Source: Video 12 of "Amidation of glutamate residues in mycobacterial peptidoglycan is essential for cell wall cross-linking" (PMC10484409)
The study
The authors use CRISPR interference, switched on with anhydrotetracycline (ATc), to lower expression of murT and gatD in Mycobacterium smegmatis. These genes encode a complex that amidates D-glutamate in peptidoglycan precursors. They then examine growth, the cell wall and drug response.

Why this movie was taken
It belongs to a pair (Movies 11 and 12) of the CRISPRi-MurT-GatD strain exposed to amoxicillin (20 µg/ml, a concentration the authors call sub-lethal) plus clavulanate (10 µg/ml, to block β-lactamases), with or without knockdown. The file has no descriptive caption; by file order this is probably the knockdown (ATc+) condition, but that is not certain. Bacteria grow in a microfluidic device with flowing medium, under a 100x objective. Single grey panel; no fluorescent marker is evident in the frames supplied. Images every 10 min; printed clock (hours:minutes) from 00:00 to 22:30. Scale bar probably 5 µm, as in the matching figure.

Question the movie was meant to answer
How do the growth, shape and survival of the cell change, if at all, during exposure to the drugs?

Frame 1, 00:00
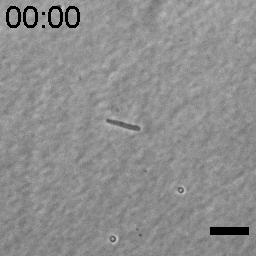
A single Mycobacterium smegmatis rod starts the experiment intact, about 4.4 µm long if the bar is 5 µm, with smooth sides, uniformly dense cytoplasm, and no visible septum or bulge. One end looks slightly broader than the other, but a still frame cannot show which pole is growing.

Mycobacteria are known to elongate by inserting new peptidoglycan near their poles, usually faster at the old pole, and to divide by building a septum near mid-cell. Turgor pushes on this wall constantly, so synthesis and crosslinking must keep pace with growth. MurT-GatD amidates the D-glutamate of lipid II, and the crosslinking transpeptidases work poorly on unamidated precursor. Amoxicillin acylates the D,D-transpeptidases (penicillin-binding proteins), and clavulanate inhibits BlaS and other β-lactamases that would otherwise destroy it. If this is the ATc+ condition, crosslinking is therefore being challenged twice, through its substrate and through its enzymes.

The movie tests whether this cell can still elongate, divide and hold its shape, or whether its wall fails. At time zero no damage is visible. That does not show that knockdown is absent, because existing enzyme and amidated wall must first be diluted by growth, and the frame does not reveal how long ATc has acted.

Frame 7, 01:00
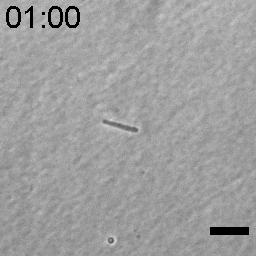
The cell stays intact and elongates only slightly during its first hour, gaining roughly 5% (about 0.2 µm), which is close to what a focus change could mimic. Measured against a stationary particle nearby, any gain seems to lie at the narrower pole, but it is too small to name that end the growing pole. Its momentary fading at 00:40 is lost focus rather than lysis, since the same dense rod is back ten minutes later.

Well-fed M. smegmatis doubles in about three hours, so a cell growing freely would be expected to lengthen by around a quarter in this time. Amoxicillin may already be slowing polar wall insertion, with or without depleted MurT-GatD, but a lag after loading into the device would look the same. The smooth sides and absence of a bulge show that the existing wall still holds turgor. Little new wall has been added, so weak crosslinking in it would hardly show yet. No septum is visible.

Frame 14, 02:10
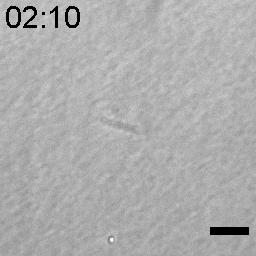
The cell remains an intact, almost non-elongating rod through 01:40, with smooth sides and dense cytoplasm. It gains at most a few percent in length over those 40 minutes, within measurement error. No septum or bulge appears. The slow growth noted in the first hour therefore continues, which makes a brief loading lag somewhat less likely but does not exclude it. Inhibited wall insertion by amoxicillin, with or without MurT-GatD depletion, is a plausible cause, but one cell without its paired control cannot separate these.

The cell's abrupt paling at 01:50, which lasts to 02:10, should not be read as lysis: the nearby particle switches from a dark to a bright centre in the same frame, so the focal plane has shifted. Lysis would make a cell pale by releasing its cytoplasm, but would not alter that particle. The apparent blurring and lengthening of the poles are equally unreliable, so growth and integrity after 01:40 remain unresolved until focus returns.

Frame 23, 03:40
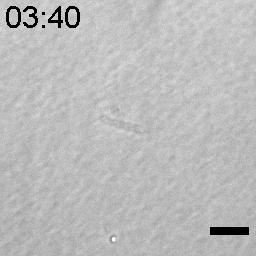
The cell is still alive as a structure and is elongating slowly but continuously. Its dense rod returns at 02:20, confirming that the earlier paling was focus loss, and it gains about 0.3 µm by 03:20. My description of it as "almost non-elongating" was therefore too strong: it has gained nearly 20% since the start, too much for measurement error alone. A freely growing M. smegmatis would be expected to have nearly doubled by now.

Measured against the surface around the cell, about 0.7 µm has been added at the pole that began narrower and only about 0.1 µm at the other, provided the cell has not slid. One pole is therefore probably the faster-growing end, which in mycobacteria is usually the old pole. Polar insertion seems to continue at a reduced rate, with amoxicillin limiting crosslinking and MurT-GatD depletion possibly adding to it. A still-sluggish inoculated cell would look similar.

This same pole, the more active one, now ends in a slight knob, but it does not clearly enlarge, so I would not call it a bulge. No septum is visible. The paling at 03:40 is again a focal shift, since the particle turns bright-centred too.

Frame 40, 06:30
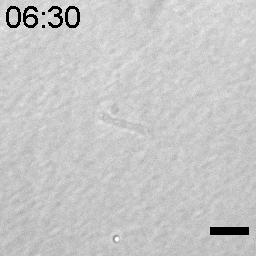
The cell keeps elongating slowly without dividing, and both poles now contribute. It reaches about 6.3 µm by 05:00 and 6.7 µm by 06:10, nearly half longer than at the start. Cells in the paired movie, in the same drugs and presumably without knockdown, grew about 2.5- to 3.5-fold in 6 hours. If that pairing is right, amoxicillin alone does not explain this slowness, and MurT-GatD depletion becomes the more likely cause.

The pole that had barely moved before 03:20 now extends by about 0.7 µm, slightly more than the other's 0.6 µm. In M. smegmatis a new pole normally lags about 3 hours, then speeds up to about 0.6 µm per hour (PMC6978421). Here both poles manage only about 0.2 µm per hour, so this looks like a second pole starting on time but building slowly. Its age is unknown.

By 04:30–05:50 the thickened part of the first pole sits a little behind a narrower tip, as a shoulder. The tip has probably grown out past it, leaving it in slightly older wall. The dense rod at 04:00, 04:30, 05:50 and 06:10 shows that the palings between, and at 06:30, are focus loss and not lysis. No septum is visible.

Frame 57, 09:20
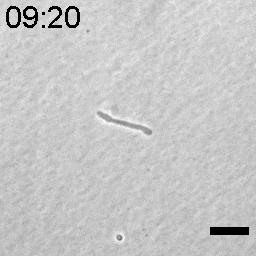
The cell is still elongating slowly and has not visibly divided, and its outline is becoming more uneven at both ends. The dense, continuous rod seen again at 07:10 and 07:30 confirms that it survived the earlier paling. It is about 7.5 µm long at 09:20, roughly two-thirds longer than at the start, when cells in the paired movie, in the same drugs and presumably uninduced, had grown some five- to sevenfold.

The shoulder behind the first pole persists, now with a longer narrow tip ahead of it, while the opposite pole has broadened to about 0.8 µm and bent relative to a middle only about 0.5 µm wide. In mycobacteria the sides are older wall and the ends newer, so recently inserted peptidoglycan is probably yielding slightly to turgor because it is undercrosslinked. The paired cells kept slim growing ends, which makes amoxicillin alone a less likely cause than amoxicillin plus MurT-GatD depletion, if the ATc assignment is right. Ordinary width variation is also possible.

Both tips have moved outward from the patch beside the cell, so both poles are growing. The cell is now in the usual range for division, yet shows no clear constriction, although an internal septum could go unseen.

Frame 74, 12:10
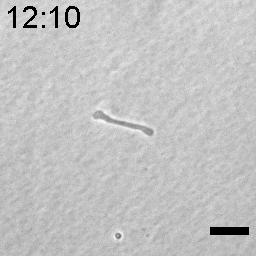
The cell's wall is now yielding at one pole. The end with the shoulder was still narrow-tipped at 09:50–10:00. It has begun to round by 10:30, and by 10:50 it is a knob about 0.9 µm wide, clearly wider than the rod behind it; by 12:10 a short blunt tip projects beyond. Ordinary width variation, which I allowed at 09:20, is now less likely, because this swelling took under an hour after ten hours of slow change.

Each tip has advanced about 1.8 µm since the start, so, if growth is polar, the knob is made of wall built during the movie. Swelling there is what turgor would do to freshly inserted, undercrosslinked wall, while older side wall keeps the middle slim. The paired cells, presumably uninduced, grew through the same hours in the drugs without such knobs, so MurT-GatD depletion probably contributes. The opposite pole remains broadened but has changed little.

The knob looks paler and mottled, perhaps from diluted cytoplasm, though a swollen end slightly out of focus would look similar. The rest is still dense, so the cell has not lysed. It has grown to about 8.2 µm, not quite double its starting length in 12 hours, with no visible division.

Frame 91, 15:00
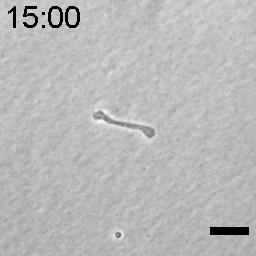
The cell has almost stopped elongating, and its second pole is now swelling. Length rises only from about 8.2 to 8.3 µm, within measurement error, while the cell's outline still gains almost a tenth in area. The pole opposite the first knob, which had "changed little" at 12:10, is already widening by 13:30, clearly club-shaped by 14:00 and about 1.2 µm broad at 15:00. The first knob has not obviously enlarged.

Both ends are deformed and the middle is still slim, so the weakness lies in the parts that moved outward during the movie and are probably new wall. This favours undercrosslinked polar peptidoglycan stretching under turgor, so that growth widens the pole instead of extending it. Position alone does not prove it: M. smegmatis lacking L,D-transpeptidases forms blebs where wall is ageing and not being made (PMC6231781). Misplaced wall synthesis behind the tip is another possibility. MurT-GatD depletion probably contributes, since the presumed uninduced cells did not form clubs in these drugs up to 13:40, when that movie ends.

The palings around 13:00–13:20 and 13:40–13:50 were focus loss, as the dense body was present at 13:30 and again at 14:00. A pale spot persists in the first knob, but its cause is unclear. The cell remains unlysed, with no visible division.

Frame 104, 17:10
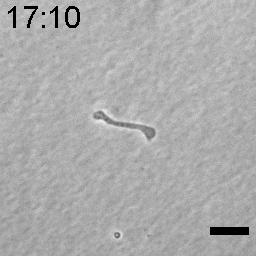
The cell is still adding or stretching wall at its second pole, but sideways instead of along its axis. Between 15:00 and 17:10 this club becomes a lopsided wedge, and one corner extends about 0.3 µm off-axis. The corner is already evident by 16:00. End-to-end length stays near 8.3 µm, while the slim middle and first knob barely change.

Uniformly weak wall under turgor should round up, so a pointed corner hints at a local site of peptidoglycan insertion that has drifted off the tip, perhaps an early branch. This gives more weight to the misplaced synthesis I mentioned at 15:00. A local patch of undercrosslinked wall giving way remains possible. Either could follow from amoxicillin acting on a wall short of amidated precursor, but this cell cannot separate the two.

The cytoplasm stays dense at 17:10, after focus-related paling at 15:20, 16:10 and 16:50, so the cell has not lysed. No division is visible. Unlysed does not mean viable, and a passively stretching wall would also change shape, so the continuing change at this pole only suggests that growth has not fully stopped.

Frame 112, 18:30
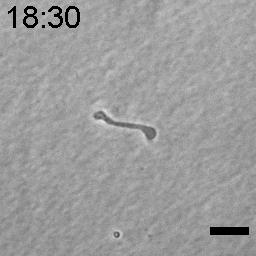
The second pole is filling out and not branching. Its off-axis corner, still fairly pointed through 17:50, is blunter by 18:20, and at 18:30 the pole is a rounded, lopsided club. The dense corner has not reached farther from the cell, so I now give less weight to the early branch I suggested at 17:10. A very faint grey fringe lies just beyond it at 18:00–18:20, too weak to interpret. Rounding is what turgor would do to soft, undercrosslinked wall spread over the whole pole, as expected if amoxicillin and MurT-GatD depletion both limit crosslinking. Diffuse insertion of peptidoglycan around the pole would look similar, and a slight focus change could account for part of the blunting.

The rest of the cell is nearly static. Its length stays near 8.3 to 8.4 µm, the middle remains slim, and the first knob keeps its size and pale spot. The cytoplasm stays dense throughout, so the weakened wall still contains turgor without lysis. No division is visible.

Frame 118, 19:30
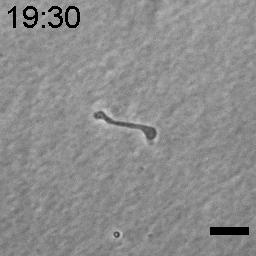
The cell holds its shape and turgor with almost no net growth, but a pale nub has appeared at its second pole. The nub is absent or only hinted at 18:30, is present at 18:40–18:50 against the off-axis corner, reaching about 0.5 µm beyond the dense edge, and is still there at 19:30. That it arrives within ten or twenty minutes and then changes little suggests something giving way and not steady wall synthesis.

The nub is much paler than the cytoplasm, so it is not an obvious dense branch. It could be a small bleb where undercrosslinked wall has yielded, a little escaped material, or a thin outgrowth lying out of focus; a halo effect at the curved edge could mimic it, although its persistence over many frames argues against that. If it is a bleb, this would place the weakest wall at the site that deformed most recently.

Length stays near 8.4 µm, and neither the slim middle nor the first knob enlarges. The undiminished density of the cell argues against any large leak so far. No division is visible.

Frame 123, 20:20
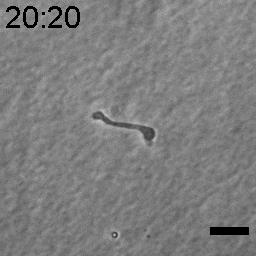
The second pole carries a small protrusion that is probably real. The pale nub I was unsure of at 19:30 persists against the off-axis corner throughout the interval, and by 20:20 it is slightly greyer and better defined, though still paler than the cell body. A halo effect is now less likely. Its tip advances only about 0.1 µm, too little to establish a growth rate. The persistence fits a small bleb of membrane or weakly crosslinked wall held out by turgor, with some cytoplasm perhaps entering. A thin outgrowth built by misplaced peptidoglycan synthesis, or leaked material clinging to the pole, remains possible.

The cell body stays dense, so any leak must be minor and the cell has not lysed. Length remains about 8.4 µm within error, the middle is still slim, and no division is visible. The first knob's pale spot is less distinct at 20:20, but a slight focus change could explain that. Weakness at this site is what limited crosslinking would produce, but the frames cannot divide it between amoxicillin and MurT-GatD depletion.

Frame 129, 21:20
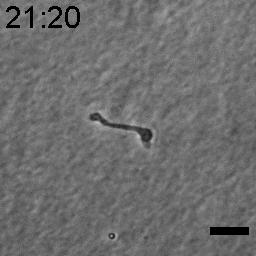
The protrusion at the second pole persists with little further extension while the rest of the cell stands still. Measured from the centre of the club, so that drift does not count, its tip has moved outward by only about 0.1 µm since 20:20, though its base now seems to spread across slightly more of the club's edge. It stays much paler than the cell body. A broad-based, nearly stable nub fits a bleb of membrane or undercrosslinked wall better than a narrow branch lengthened by misplaced synthesis, although leaked material lodged at the pole would look similar. If it is a bleb, something still holds it against turgor.

The club and first knob look more mottled, each with a small pale spot inside. Uneven cytoplasm is possible, but the dimming field, which raises contrast, or a slight focus change could also bring this out. The body remains dense, so any leak is limited and the cell has not lysed. Length stays near 8.4 to 8.5 µm, with no visible division.

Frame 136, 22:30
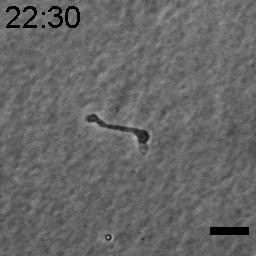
The weakened wall at the second pole has given way further, and the protrusion has abruptly enlarged. It stays a small grey nub, no longer than at 21:20, until 22:00. By 22:10 it is a pale sac with a thin distinct rim, its tip roughly 0.6 µm farther out after allowing for drift, and it then barely changes through 22:30. The near standstill of the nub therefore ended in a sudden step, the second after the nub's own abrupt appearance at about 18:40. The nearby particle looks unchanged, so focus alone is an unlikely cause.

Steps followed by pauses fit membrane bulging through a local break in undercrosslinked wall better than steady branch synthesis. The sac's paleness suggests dilute contents, though a clump of leaked material is not excluded.

The body stays dense and about 8.5 µm long, so its cytoplasm is largely retained. The movie ends with an undivided, deformed, unlysed cell about 1.9 times its starting length. The paired cells, presumably uninduced, had grown into a branching cluster within 13:40 in the same drugs, so MurT-GatD depletion probably added much to amoxicillin's effect, if the pairing is as inferred. Whether this cell is viable cannot be judged without recovery.

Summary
Mycobacteria insert peptidoglycan near their poles, and the new wall must be crosslinked fast enough to resist turgor. Amoxicillin blocks the crosslinking D,D-transpeptidases, clavulanate protects it from β-lactamases, and MurT-GatD depletion, if ATc was present, would give transpeptidases a poorer substrate.

The single rod began smooth and about 4.5 µm long. It elongated slowly, first mainly at one pole and from about 03:20 at both, reaching about 8.2 µm by 12:10. Its first pole was slightly knobbed by 03:00 and shouldered by 05:00. That pole swelled into a knob between 10:00 and 10:50, and the other became a club by 14:00–15:00. Elongation then almost stopped while the second pole kept changing shape and the middle stayed slim. A pale nub appeared there at about 18:40 and abruptly became a sac between 22:00 and 22:10. Undercrosslinked polar wall yielding to turgor probably explains this sequence. The dense body persisted to 22:30 without visible division; the palings, such as 03:40, were focus loss.

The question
The movie answers partly. Growth and shape are clear for this one cell: it lengthened about 1.9-fold in 22.5 hours, stalled, deformed at both poles (00:00 against 15:00) and put out a pale sac. No constriction was seen, although an internal septum could be missed.

In the paired movie (Movie 11), two cells grew about 2.5- to 3.5-fold in 6 hours and formed branching clusters by 13:40, without swollen poles of this kind. If that is the uninduced condition in the same drugs, amoxicillin alone did not stop growth, and MurT-GatD depletion probably sensitised this cell. The ATc assignment is inferred, only one cell stands on this side, and without knockdown in the absence of drug the two effects cannot be apportioned.

Survival is unresolved. The dense body at 22:30 argues against complete lysis, but cannot show that the cell could recover, and the sac may mark the start of failure.

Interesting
1. The poles failed unequally and in the order they grew. The pole that extended first became a knob by 10:50 and stabilised; the other, which took off after about 3 hours, became the club and produced the sac. Such a delay resembles the normal lag of a new pole (PMC6978421), but pole ages here are a guess. Pulse-chase labelling with fluorescent D-amino acids, in cells of known pole age, would test it.

2. The nub and the sac each arrived within ten or twenty minutes, yet the body stayed dense. Membrane may have bulged through a local break while most cytoplasm was retained; I am moderately confident of a real protrusion, less of its nature. A membrane dye, cytoplasmic GFP and propidium iodide would separate an intact bleb from leaked material. Osmotic support should reduce a turgor-driven bleb, as it does in M. smegmatis lacking L,D-transpeptidases (PMC6231781).

3. Length plateaued near 8.3–8.5 µm while the outline still gained about a quarter in area after 12:10, mostly at the second pole. Elongation may have lost its confinement to the tip, or the soft wall may simply have stretched. I am fairly sure of the plateau, unsure of the mechanism. Wag31 (DivIVA) imaging with D-amino acid labelling would distinguish them.

